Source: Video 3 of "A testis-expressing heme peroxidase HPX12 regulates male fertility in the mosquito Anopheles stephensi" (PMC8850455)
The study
The authors inject double-stranded RNA into 1–2-day-old adult males to knock down HPX12, a heme peroxidase gene expressed in the testis, with dsLacZ-injected males as controls. They then examine the male reproductive organ (testis, seminal vesicle, accessory glands), its sperm, and reproduction after mating.

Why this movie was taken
It belongs to a set of live recordings of dissected male reproductive organs and their sperm. A freshly dissected organ is put in saline under a coverslip and pressed gently so that it ruptures and releases sperm, then filmed through a light microscope (40x objective given for the sperm recordings). No fluorescent marker or dye is mentioned for these recordings. Single panel. The caption gives only the video number, so whether this male is a control or an HPX12 knockdown is not known. Frame interval and duration are not stated; a scale bar is printed at lower right, but its value is hard to read.

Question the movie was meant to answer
What do the dissected organ and the released sperm look like, and do the sperm move, and how?

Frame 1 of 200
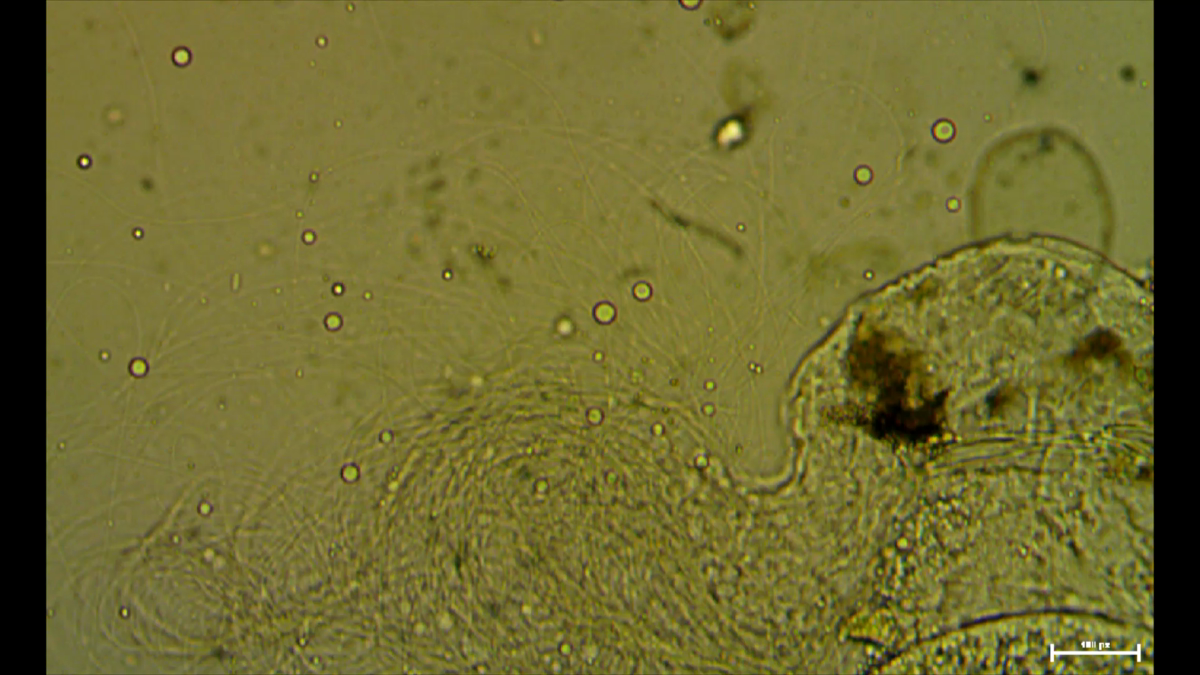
The male reproductive tract has been ruptured and is spilling its sperm into saline. In Anopheles, germ cells develop in cysts inside the testis, where spermatids elongate in synchrony. Mature sperm then pass down the vas deferens to the seminal vesicle, and the accessory glands add the secretions that form the mating plug. Each sperm is a long thread, mostly flagellum, driven by dynein motors sliding the axoneme's microtubules and by ATP from mitochondrial derivatives running along the tail. HPX12 is a heme peroxidase, so it probably helps control peroxide in this tissue; losing it could damage sperm membranes or their energy supply. The experiment asks whether sperm form and beat normally, but this male's treatment is unknown.

The organ still has a sharp wall around part of its contents, with dark brown pigment probably in its sheath and a patch of granules that may be gland secretion or lipid. Beside it, sperm lie in a dense, curving swirl, many aligned with their neighbours as if still keeping the packing they had inside, while single threads fan out into the saline at the edge. The round droplets among them are probably lipid from torn tissue. So elongated sperm were made and can be released; whether they beat cannot be judged from one frame.

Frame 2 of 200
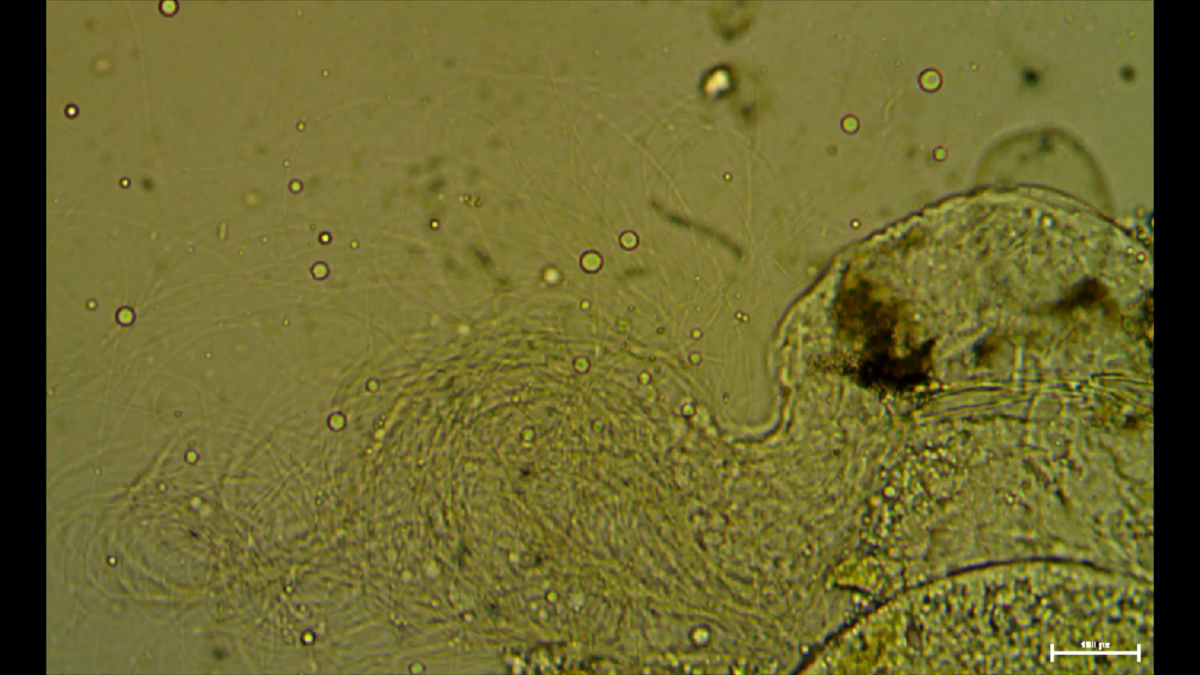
The sperm mass and the torn organ hold their arrangement over this interval, with no sign of bulk release or swimming. Everything in the specimen shifts together because the slide was moved: the droplets keep their spacing to one another, to the sperm swirl and to the organ wall. So no current is carrying sperm out of the organ, and the curved alignment of neighbouring threads persists, probably because such long flagella stay entangled. That does not show the sperm are immotile, since a flagellum can beat without moving the mass, and two frames with no known interval cannot resolve a beat.

The move exposes more of a rounded compartment beside the ruptured part, with a smooth, intact wall and densely granular contents, unlike the threads in the swirl. It is probably an accessory gland filled with secretory material, which would mean the pressure tore the sperm-holding part while sparing much of the gland.

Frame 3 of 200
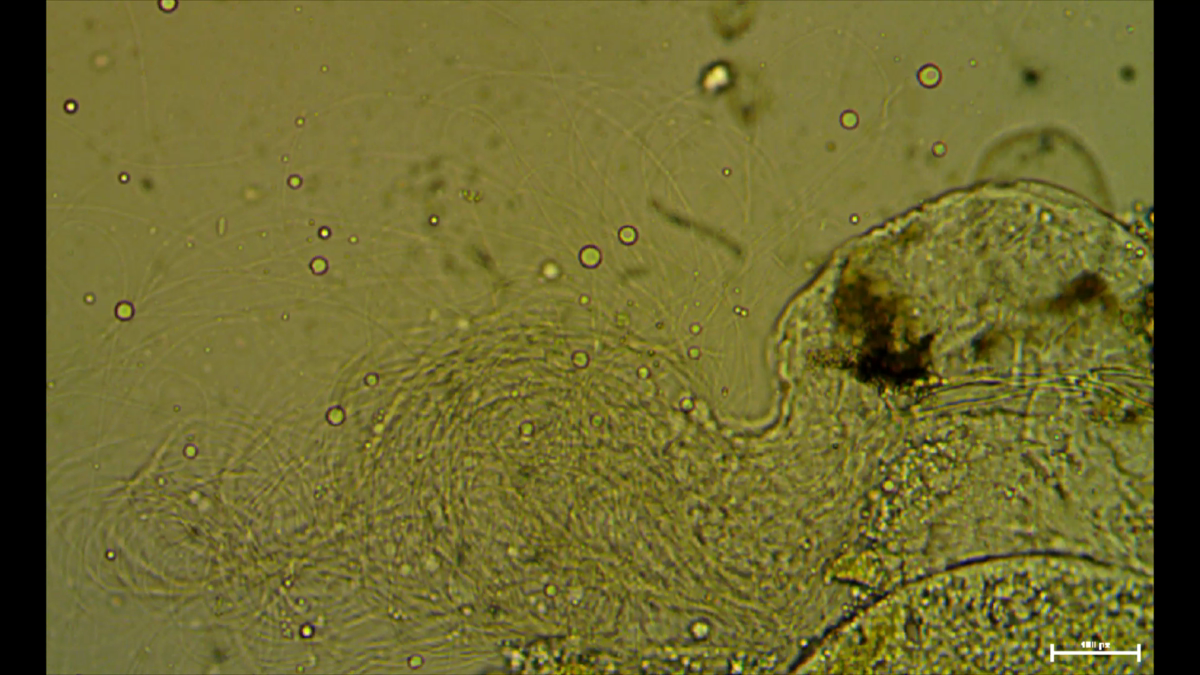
The sperm mass and the ruptured organ again show no resolvable change. The sperm swirl, the droplets caught in it, the organ wall and the pigment all shift by the same small amount, so the specimen is drifting as a unit. No sperm can be seen swimming free, and no more contents leave the tear. The pressure that forced the sperm out has therefore probably been spent, leaving the long flagella held by entanglement. Faint differences in texture within the swirl are too small to call flagellar beating, so motility remains undecided.

The short dark rod and the pale arc beyond the organ do not share the drift, so they are probably dirt in the optics rather than sperm or tissue. Inside the organ, the fine parallel lines beside the pigment also keep their arrangement; they may be folds of stretched sheath or tracheal branches, the air tubes that supply oxygen to insect tissue. The neighbouring granular compartment, probably the accessory gland, keeps its wall intact.

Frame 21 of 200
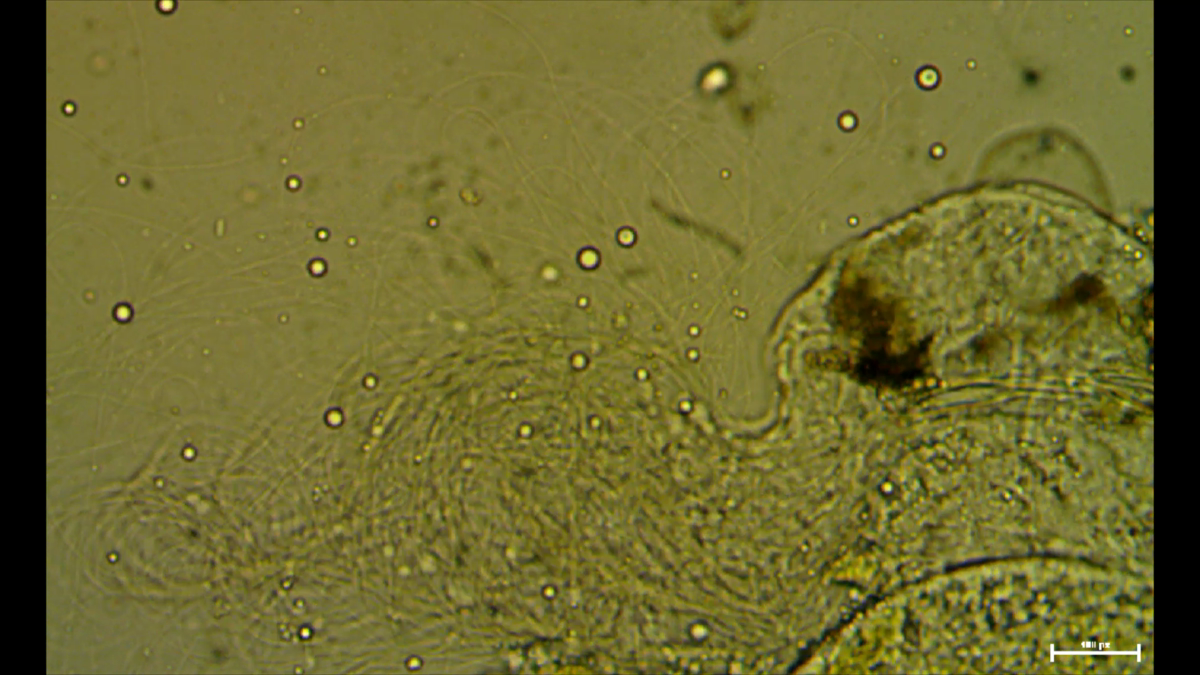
At least one released sperm is moving in place, while the mass as a whole stays put. Beside the outer whorl, an isolated loop of flagellum changes shape every few frames: one limb swings in and out and the apex flattens and rises. The focus is nearly steady for most of this time, and the droplet inside the loop, the neighbouring threads and the organ wall hold their positions, so neither slide drift nor a general current explains it. Such fast, local reshaping fits flagellar beating, probably powered by dynein. The swirl, the granular patch and the long arcs keep their arrangement, with no thread escaping and no further spill, so any other activity is weak or hidden in the tangle.

Late in the interval the operator refocuses, so the altered texture of the swirl is not flagellar activity. The new plane shows some single threads arching far into the saline and others coiled in rings at the far end of the mass, so the released sperm occupy several depths and form long, flexible loops. The droplets now have bright centres and dark rims; such lens-like behaviour fits lipid but does not identify it.

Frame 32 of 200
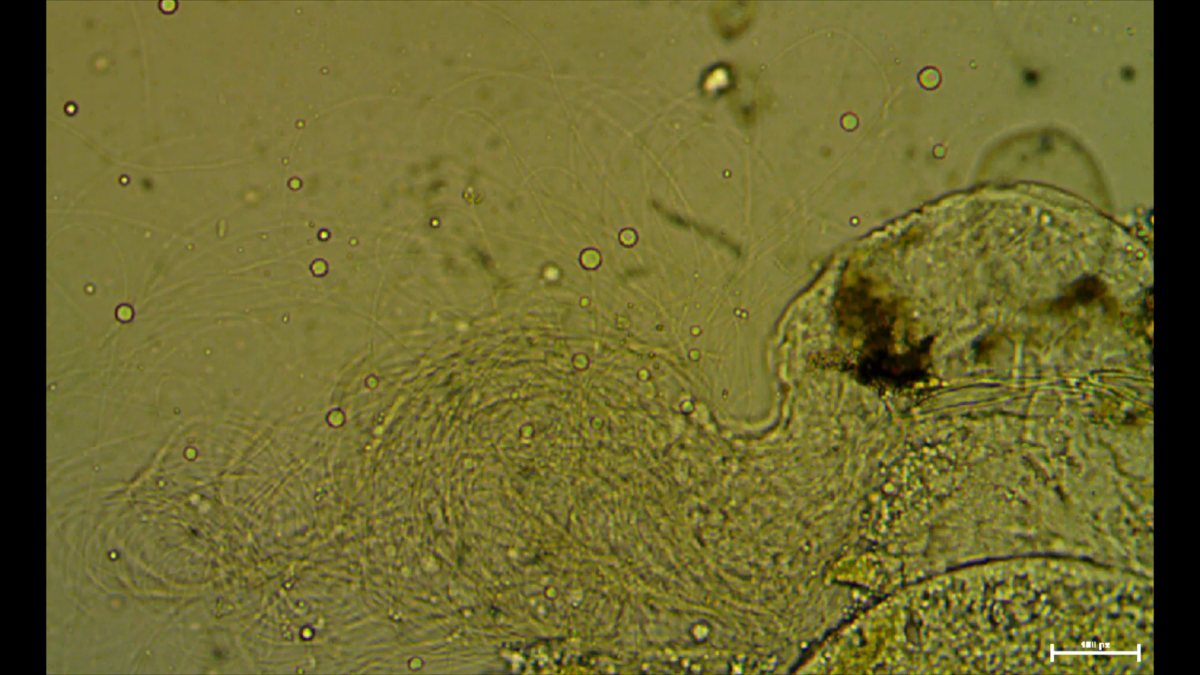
The released sperm stay in place, and defocus hides most of them for part of this interval. The isolated loop beside the outer whorl is a narrower, taller arch as it comes back into view than it was before, so its flagellum has probably kept bending; the focus change makes this weaker evidence than its reshaping in steady focus. The long threads arching through the saline keep the same curves from start to finish. Activity therefore seems to differ between sperm, with one tail bending and most neighbours still or too slow to show it. Low contrast or sticking to the glass could also hold the others, and the male's treatment is unknown, so this cannot be linked to HPX12.

Another refocus, not beating, sharpens the mass into nested arcs. Many flagella lie side by side around a shared curve, and the threads lead back toward the organ beneath its folded wall, probably the way they came out. The granules there reappear with focus rather than being newly released, and the adjacent gland-like compartment remains intact.

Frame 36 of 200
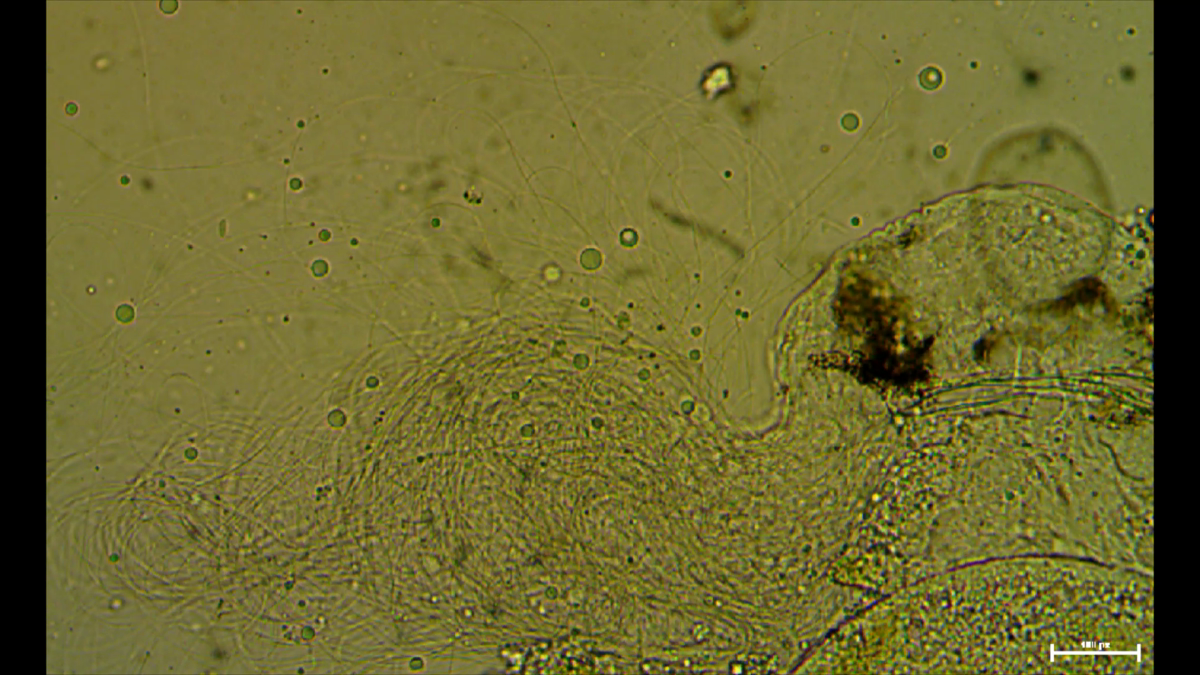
The loop beside the outer whorl keeps changing shape, shrinking and then rising within a few frames, while the rest of the released sperm show no bending, escape or further outflow. A gradual focus change runs through the interval, but the droplet inside the loop keeps its place, so the loop's changing outline probably includes real flagellar bending. The same focus change accounts for the altered look elsewhere: droplets in the saline, sperm mass and organ all turn from bright to dark together without moving relative to one another. The many small dark spots are therefore existing refractile bodies brought into view, not new secretion.

This plane separates the mass into at least two adjoining whorls. Their flagella run side by side around different centres, probably because long, flexible bundles coiled as they left the organ, though they may keep some packing from inside. Thin single threads can also be followed farther into the saline, holding smooth arcs. In the organ, the parallel lines and a wavy thread sharpen without bending, so neither shows contraction or beating.

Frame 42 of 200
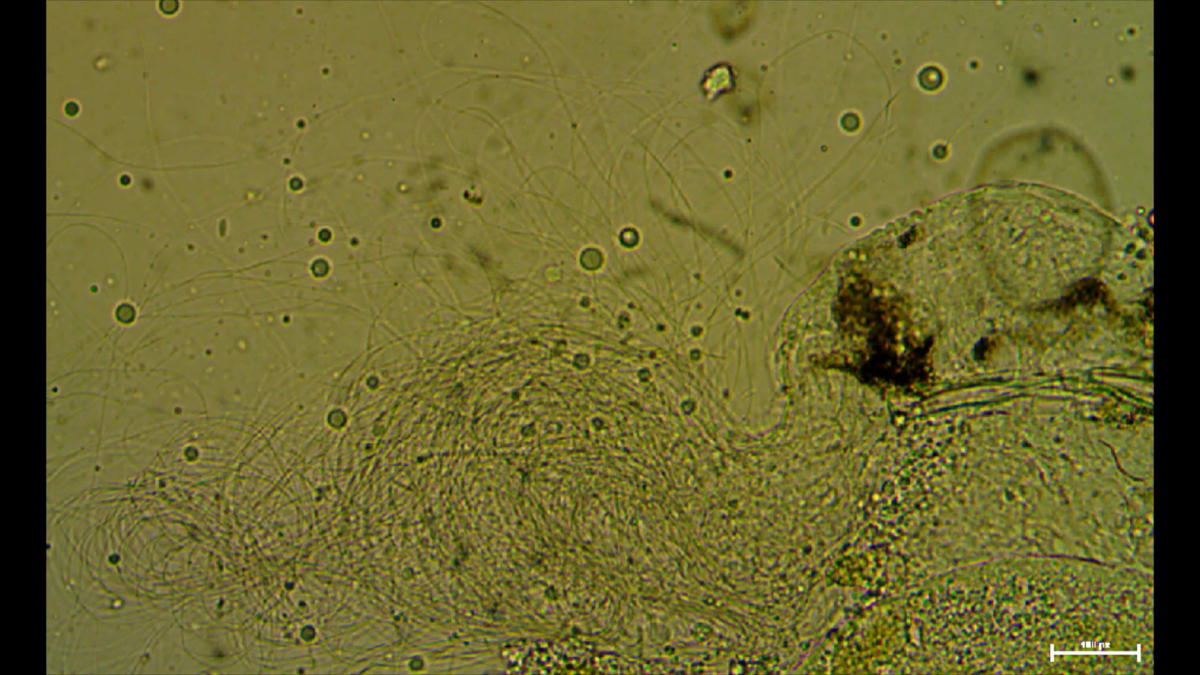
One flagellum is bending in the fringe while the mass around it neither spreads nor visibly beats. The loop beside the outer whorl tilts and reshapes between neighbouring frames, even as the focus settles toward the end, and the droplet it encircles does not move. That suggests a beat too weak or too confined to stir the saline, so still droplets elsewhere do not prove still tails: those lodged among the main whorl's flagella keep their places, but tight entanglement or sticking to the glass could hold them.

The new focal plane brings out many more long threads looping from the mass into the saline, so the loose fringe is denser than it first appeared. Because some threads sharpen as others fade, their changed outlines cannot be read as bending. Near the pigment, fine curved threads now show inside the organ's notch and seem to run on into the released mass, probably sperm still spanning the tear. The wall of the gland-like compartment fades gradually while its granules stay put, so it has gone out of focus, not burst.

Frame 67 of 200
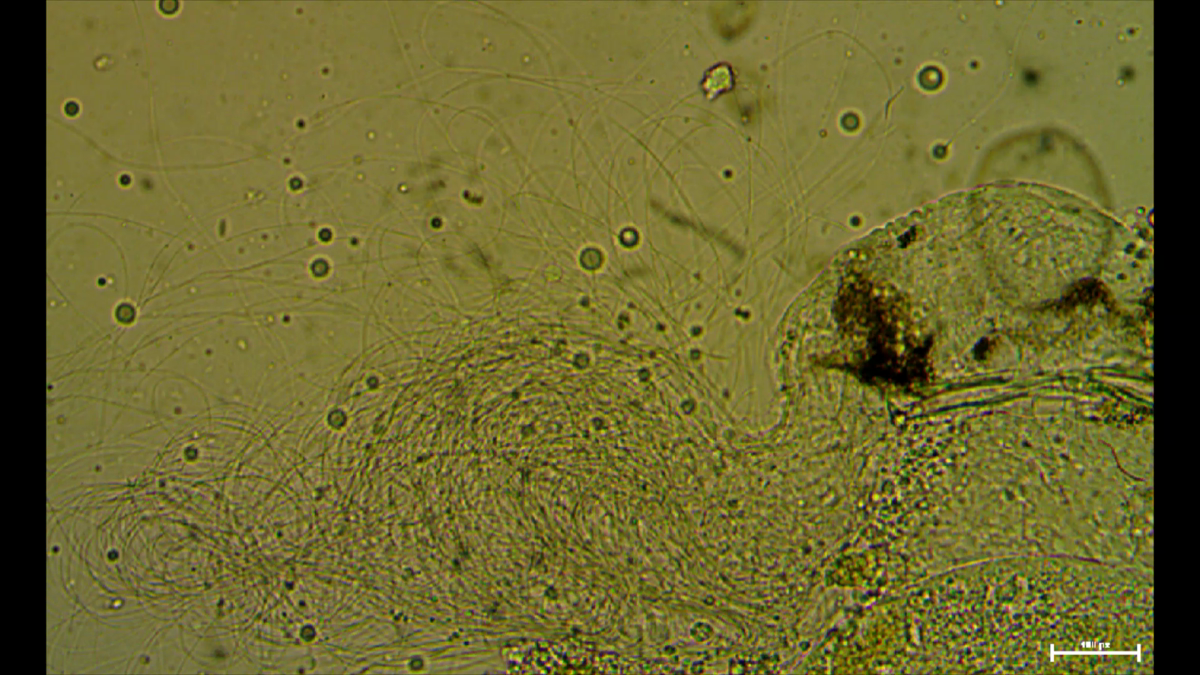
At least one released sperm is beating rhythmically without going anywhere. With focus now steady, the isolated loop of flagellum beside the outer whorl swings in and out about once every 15 frames, each limb moving by less than a tenth of the loop's width. The droplet inside the loop and those around it stay fixed, so this is not slide movement or a current; it is probably dynein-driven bending of that flagellum, although unseen neighbours tugging at its base could contribute.

Other tails move more slowly. A long thread arching from beside the organ's notch over the saline drifts sideways toward the organ by several times its own thickness and stays there, and fine threads near the far end of the mass rearrange. These slow shifts have no shared direction, so slow bending or weak residual flow could cause them. The main whorl barely changes: its nested arcs and trapped droplets keep their places. No sperm swims free. The beat is therefore confined to a few loose tails, probably with their ends still held in the tangle, and it produces no visible progress.

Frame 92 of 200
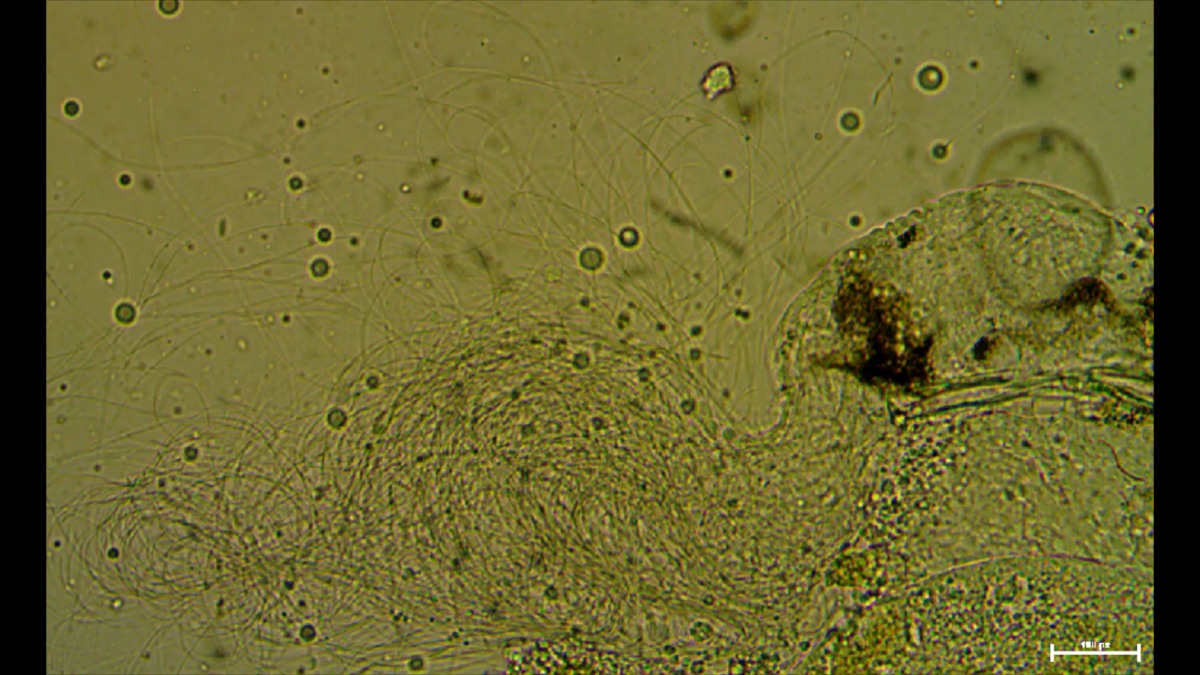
The looped sperm beside the outer whorl keeps beating, and its bends travel along the tail. Through steady focus it repeats about every 15 frames, and each outward swing appears first in the limb nearer the main mass, then toward the apex, with the far limb following the same order. A standing wobble or a passive shake would move the limbs together; a moving bend is what dynein-driven sliding along an axoneme should produce. The droplet inside the loop still does not move, so a current is not driving it.

Elsewhere, the short kinked thread above the organ shifts as a whole toward the main mass by about a third of its length within a few frames, staying dark and distinct, and then rests. A jerk from the long thread it seems to join would explain this, but its cause is not visible. A few small droplets beyond the far end of the mass creep gradually inward while larger ones stay put, so weak local flow also exists. Both whorls keep their form and no sperm swims away, so this beating gives no visible progress.

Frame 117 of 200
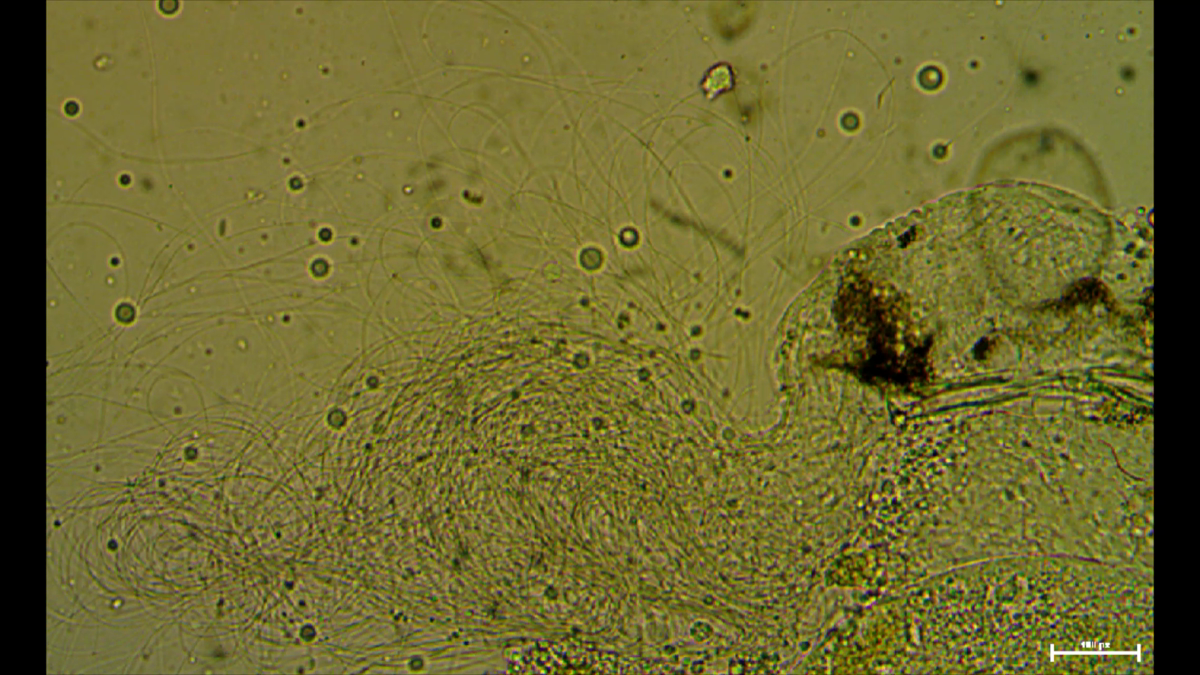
The looped sperm beside the outer whorl continues its rhythmic beat through a short surge of fluid. Its cycle stays near 15 frames, and bends still run from the limb nearer the main mass toward the apex, so the beat comes from the tail and not from the current.

The surge itself is clear. Beyond the far end of the mass, small loose droplets shift toward the open-saline side within about four frames, then nearly stop, while the larger droplets and the organ wall stay put. This is uneven local flow, probably slow resettling of saline under the coverslip; one small tail beating nearby seems too weak to drive it. A droplet inside the outer whorl moves much less, probably because the flagella around it resist flow. The long arch from beside the notch swings back away from the organ, starting before the surge and ending after it, so flow cannot explain all of it. The short kinked thread also swings out and back once. No sperm swims free, and the main whorl keeps its nested arcs.

